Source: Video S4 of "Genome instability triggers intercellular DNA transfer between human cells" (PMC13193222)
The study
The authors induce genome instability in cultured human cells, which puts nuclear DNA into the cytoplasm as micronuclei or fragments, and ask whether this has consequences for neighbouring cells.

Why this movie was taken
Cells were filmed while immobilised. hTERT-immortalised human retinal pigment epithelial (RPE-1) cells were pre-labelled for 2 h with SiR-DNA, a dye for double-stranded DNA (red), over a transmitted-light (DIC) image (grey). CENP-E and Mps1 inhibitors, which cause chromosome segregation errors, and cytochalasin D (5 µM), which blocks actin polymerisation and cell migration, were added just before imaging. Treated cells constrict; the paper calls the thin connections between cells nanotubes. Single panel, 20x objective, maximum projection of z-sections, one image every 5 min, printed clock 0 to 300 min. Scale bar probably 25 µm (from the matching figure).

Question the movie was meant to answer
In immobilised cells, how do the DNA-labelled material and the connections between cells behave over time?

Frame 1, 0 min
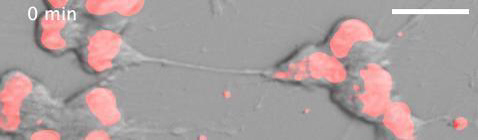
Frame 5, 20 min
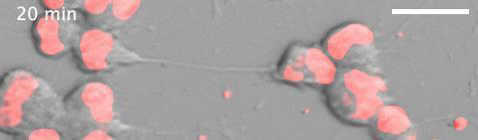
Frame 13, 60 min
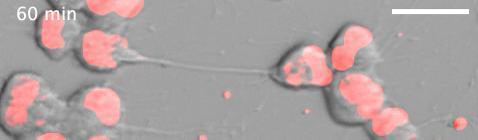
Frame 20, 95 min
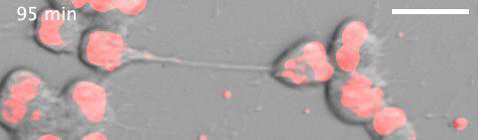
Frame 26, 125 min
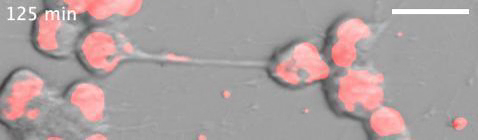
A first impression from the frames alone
DNA bodies and lobes change in cells with no visible division, so they may not need missegregation during the movie. Nuclei are already lobed and fragments present at 0 min although the inhibitors are said to be added just before imaging. No cell in this crop clearly goes through mitosis, yet the donor brings out a body at 25 to 35 min and neighbours keep protruding lobes. Cytochalasins are long known to make nuclei protrude or be extruded. The drug used to immobilise cells may therefore help create the DNA cargo as well as the retraction tubes. This concerns interpretation, since the movie has no cytochalasin-only control.

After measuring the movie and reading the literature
Lobed nuclei and DNA bodies without visible division
In one five-hour clip of cells rounded up by an actin-blocking drug, most nuclei are lobed and one small DNA body travels to a neighbour with no division seen, but the cells were already treated for at least 70 minutes and no matching film of that drug alone shows the DNA, so the cause of the lobes and the origin of the body remain untested.

The first reader saw lobed nuclei, DNA bodies and no mitosis, and suggested that the drug used to hold cells still may also make the DNA that travels. The description mostly holds. The cause cannot be tested here: no film shows labelled nuclei in cytochalasin D alone, and no cell is followed from before treatment.

Lobes are present from the first frame and no cell in view is seen to divide in 300 min. Only 3 of about 8 nuclei could be tracked by area throughout, without abrupt change; the others were judged by eye. The tracker was not tried on a real mitosis. Pooled outlines are less convex than in Video S1, which has the same dye and mitotic inhibitors without cytochalasin (0.84 against 0.93). That is one movie against one, with repeated measurements of few cells. One of three tracked nuclei stayed smooth, and lobed nuclei also occur without cytochalasin, so a uniform drug effect is not shown.

The clip's zero is not drug addition. Five panels of Figure 1B align to the movie with a 70-min shift; a sixth is 3.5 pixels off and a seventh was not measurable. The "-140 min" panel is therefore 70 min before the clip, and small red spots lie at both tube mouths. They could be noise or other bodies. A division in the unseen interval, or before drug, could have supplied the cargo.

The single transferred body appears at 30 min in one step, nearly vanishes at 60 min and returns. Only about 3 um of depth was imaged, so it may have drifted into view. One debris spot and image sharpness rise slightly in that same step, which favours focus; neither falls at 60 min, which does not. The donor became less convex and grew a side lobe as the body appeared, which favours budding. I put an earlier body at 60% and budding at 25%.

The paper does include a cytochalasin-only arm for transfers: about 1.2% of cells against about 4.2% with mitotic inhibitors. Cytochalasin therefore does not account for most of that increase, though it could contribute to the background. Later experiments left the drug out because of toxicity, and transfer was still seen with labelled chromatin.

Nuclear distortion by cytochalasin D (PMC516025) and interphase micronuclei (PMC3206950) are known. What remains is a fair caution about one assay. The deciding experiment is to film DNA-labelled cells from before cytochalasin alone, with deeper stacks.

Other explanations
A. The body buds from the interphase donor nucleus at about 25-35 min. For: side lobe and body appear together, donor solidity 0.91 to 0.84, no signal at 0-25 min. Against: single-step appearance, loss at 60 min, earlier spots; no stalk resolved. 25%. The remaining 15% for the body's origin is unresolved.
B. Missegregating mitosis after drug but before the clip, one specific route within (ii). For: at least 70 min unseen; inhibitors raise transfers about 3.5-fold over 16 h. Against: no lineage for this donor. 25%.
C. Lobes mainly reflect shallow focus, projection, overlap and display threshold. For: about 3 um depth, merged nuclei, hard-edged overlay; one debris spot and sharpness rise at 30 min. Against: smooth and lobed nuclei in the same frame; no focus or debris drop when the body fades at 60 min. 25% as the main cause of lobing.
D. Lobes mainly from mitotic inhibitors, earlier bad divisions or toxicity. For: some lobed nuclei without cytochalasin; authors mention toxicity of actin inhibition. Against: lower solidity here than in Video S1; no collapse in 300 min. 20%.

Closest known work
Nearest opened: PMC516025 (passages): cytochalasin D alone distorts and folds HL-60 nuclei and makes cells multinucleate over days. Same drug and shape effect; differs in cell type and time, with failed cytokinesis as confounder. 
PMC3206950 (opened, passages): micronuclei form in interphase by nuclear budding coupled to membrane blebbing; same idea of bodies without mitosis, no cytochalasin result found and no transfer.
PMC13193222: the source, with the transfer itself.
PMC5507932 (opened by word search, no match; abstract only): actomyosin regulates nuclear shape.
Abstracts only: PMC2851613 (mitotic micronuclei and interphase buds under replication stress); PMC3564703 (demecolcine-induced micronuclei later treated with cytochalasin B); PMC13761373 (nuclear blebs usually form within 12 h after mitosis).
Left as new: only the untested possibility that cytochalasin D helps make transfer cargo in RPE-1 within hours.

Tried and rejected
Rejected: 25-35 min as a proven budding time; 0 min as drug addition. Not rejected after rechecking: a small focus change at 30 min, since one debris spot (+25%) and sharpness (+12%) rise in that step, although the other debris spot is flat and no drop accompanies the fading at 60 min. Could not use S2/S3 as nuclear controls, no DNA label. Solidity size depends on segmentation. Not run: tracker on a known mitosis; counting per cell in Video S1.

